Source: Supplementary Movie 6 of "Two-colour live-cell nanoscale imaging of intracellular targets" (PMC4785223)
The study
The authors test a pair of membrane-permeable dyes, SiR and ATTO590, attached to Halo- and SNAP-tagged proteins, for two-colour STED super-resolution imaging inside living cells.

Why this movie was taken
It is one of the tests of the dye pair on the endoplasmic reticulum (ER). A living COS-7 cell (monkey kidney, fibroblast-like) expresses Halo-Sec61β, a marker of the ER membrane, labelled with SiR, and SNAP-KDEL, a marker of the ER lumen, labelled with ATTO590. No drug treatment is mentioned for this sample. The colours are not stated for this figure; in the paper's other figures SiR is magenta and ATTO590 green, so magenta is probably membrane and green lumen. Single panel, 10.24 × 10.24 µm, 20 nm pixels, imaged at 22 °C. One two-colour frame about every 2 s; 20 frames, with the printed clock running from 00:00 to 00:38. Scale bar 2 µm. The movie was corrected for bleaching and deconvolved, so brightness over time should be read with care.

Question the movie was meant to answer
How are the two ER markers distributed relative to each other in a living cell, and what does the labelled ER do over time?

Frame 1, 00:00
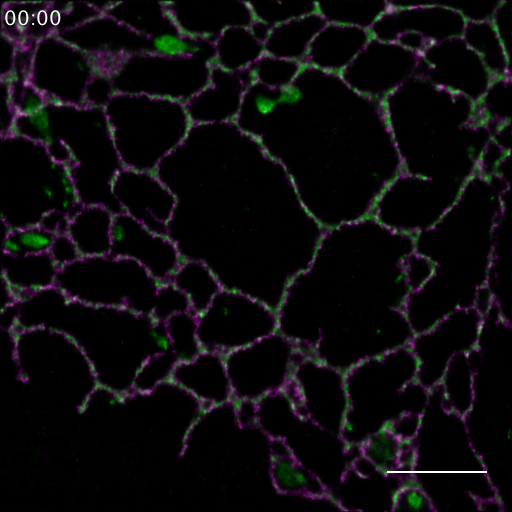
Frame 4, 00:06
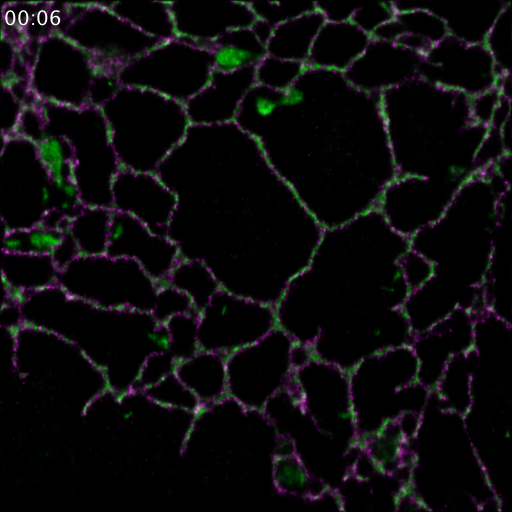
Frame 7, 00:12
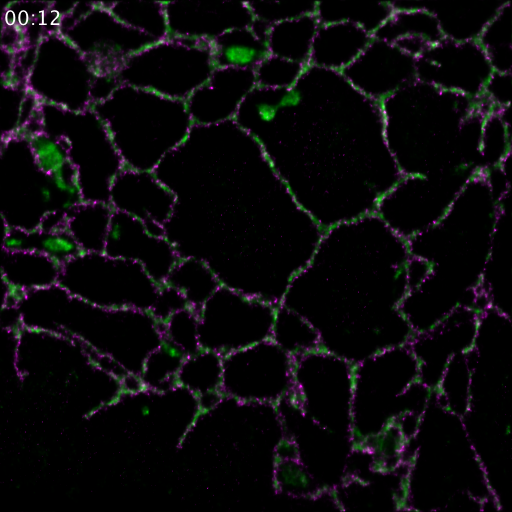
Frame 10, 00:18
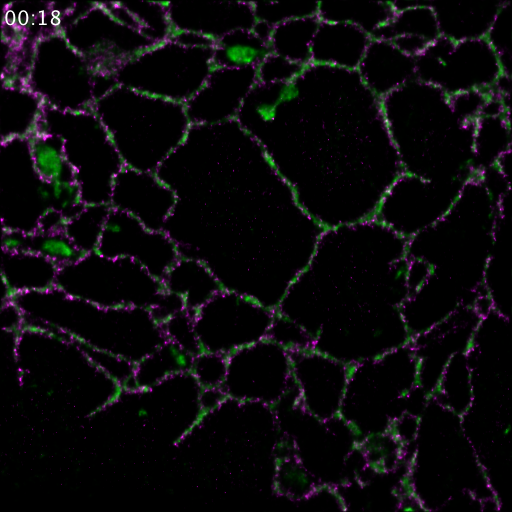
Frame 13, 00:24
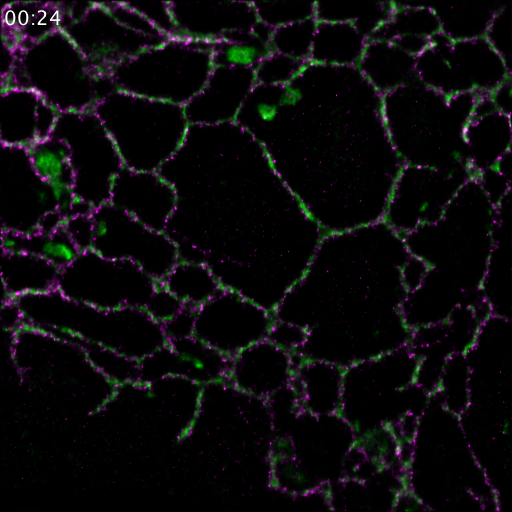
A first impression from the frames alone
Three separate bodies all stop within the first 6–12 s, while the ER keeps remodelling. Seen: the uppermost body travels over 1 µm and is parked by about 00:10. The left body slides down and is nearly still by 00:06–00:08. The oval body, not tracked in the notes, shifts roughly 0.4–0.5 µm to the right by about 00:12 and then stays put. They move in different directions past a nearly stationary framework, so stage drift does not explain it. None makes another long run in the remaining 26 s. Established: organelle transport is intermittent, and cooling or strong light can slow it. Inference: near-simultaneous arrest may mean STED light or cooling stops organelle transport before ER tubule dynamics, or each body reached a docking site. With n = 3, coincidence is possible.

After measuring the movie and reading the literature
Three organelles park early; probably ordinary stop-and-go transport
In one living cell, three dye-filled bodies, probably lysosomes, finish a short move within about 10 seconds of the first frame while the surrounding ER keeps shifting; one of them started only after filming began and a fourth, smaller body moves later, so normal stop-and-go transport is the likeliest reading, though one short movie cannot rule out an effect of light.

The light-arrest claim cannot be tested here: there is no recording before illumination, at another dose, or at 37 °C. What can be tested is whether the bodies stop, and whether arrest is the only reading.

Green bodies without ER membrane signal lie among the tubules of one COS-7 cell. They are probably endolysosomes holding ATTO590 substrate, since Supplementary Fig. 5 shows 590-BG puncta in non-transfected cells; no lysosome marker was used.

The stops are real in 3 of 3 named bodies. The uppermost covers 1.4 µm, then 0.08 µm net in the last 26 s. The left covers about 1 µm, nearly all in two intervals. The oval moves about 0.5 µm, mainly in frames 3-5. Their last large steps end at 00:06, 00:04 and 00:08; the left and oval creep another 0.2-0.3 µm. Drift is about 32 nm at most, and nearby ER does not travel with them. ER motion stays at 40-51 nm per frame, by a method that recovers known shifts.

Arrest by light is weakened by three single cases. The oval was at rest for two intervals under the light, then ran. A fourth, smaller body moves at 00:08-00:14 and again at 00:18-00:24; a shape-independent tracker and the pictures agree. In Movie 5, at the same temperature and stated powers, one large body, with a different label, moves about 1 µm between 00:22 and 00:24.

Evidence the other way must be stated. Movement is concentrated early: the shift test gives 0.003 for the three bodies and still 0.002 with the fourth included. None of the three ran again in about 30 s. The test is post hoc, on bodies picked for stopping, and two were already running at frame 1, so their runs could only end. The oval alone gives 0.16. In Movie 1 a small dot also slows after four steps.

Docking to ER fits 1 of 3: the left body's ER-lined outline grows around its stop, then partly falls; the oval's declines and the top's does not rise. The dye-swapped Movie 7 has no ATTO590-rich bodies in 120 frames by a detector that finds five in Movie 6, so it offers no repeat.

The paper shows the bodies unmarked in Fig. 4b and does not discuss them. Run-and-pause lysosome motion is known, cargo pauses likewise. Ordinary transport is the best reading at about 70%; a light effect on large dye-loaded bodies remains possible at about 10%.

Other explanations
1) Strong light slows large dye-loaded bodies before ER dynamics (about 12%). For: front-loaded stops, no rerun in 3 of 3, ER steady. Against: oval starts under light; the fourth, also dye-filled, body moves later; Movie 5 body moves late. Exposure before frame 1 is not stated. 2) Docking at ER sites, each body separately (about 10%, and compatible with run-pause). For: left body's ER-lined outline goes from 0.29-0.50 (frames 1-5, frame 3 0.50) to 0.58-0.71 (frames 6-12). Against: it falls to 0.46-0.58 in several later frames; the oval goes from 0.79 to about 0.4; the top shows no rise at its stop. So 1 of 3 agrees. 3) Cooling as trigger (about 3%): a steady 22 °C gives no event at frame 1; unmeasured temperature change after mounting cannot be excluded. 4) Drift, scan, splice or focus (about 2%): drift and ER flow exclude most. The left body brightens (83 to 119), so part of its motion may be along the focus axis. The remainder (about 3%) is other causes, such as elastic recoil.

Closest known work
Nearest, PMC3908945 (opened at keyword passages): lysosomes in BS-C-1 monkey kidney cells alternate directed runs with diffusive periods; enlarged ones run too. Same: run-pause of (inferred) lysosomes. Differs: 37 °C, confocal, median about 0.6 µm/s against about 0.25 µm/s here. PMC12937800 (opened at passages): cargo pauses can take up to 80% of travel time. PMC8316374 (opened at passages): SNX19 tethers endolysosomes to ER and restricts motility. PMC8302662 and PMC8114953: search openings only. Searches on light-induced lysosome arrest and on temperature gave no direct match among returned titles. Left as new: only the early timing in one cell, which is untested as a light effect.

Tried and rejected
My earlier view that the late mover breaks the statistical pattern: rejected, the shift test with it gives 0.002. My doubt that its second movement was shape change: a peak tracker and the pictures show a real step. Frame-to-frame correlation as ER activity: confounded by the bodies and noise, replaced by masked flow. Body detector on Movie 7: finds 5 bodies in frame 1 of Movie 6 as control; in Movie 7 none in the ATTO590 channel in 120 frames, and lumen-rich patches in the SiR channel that increase with time; in the part of the field and frames viewed (to frame 40) these look like ER sheets. Later patches not viewed in detail. Tracks of the lower-right diffuse body and the dumbbell's dim lobe jump between objects and were not used; the body near (118,232) drifts 96-159 nm/step in frames 9-14, a possible second late mover. The 2 s sampling could not link cytosolic specks.

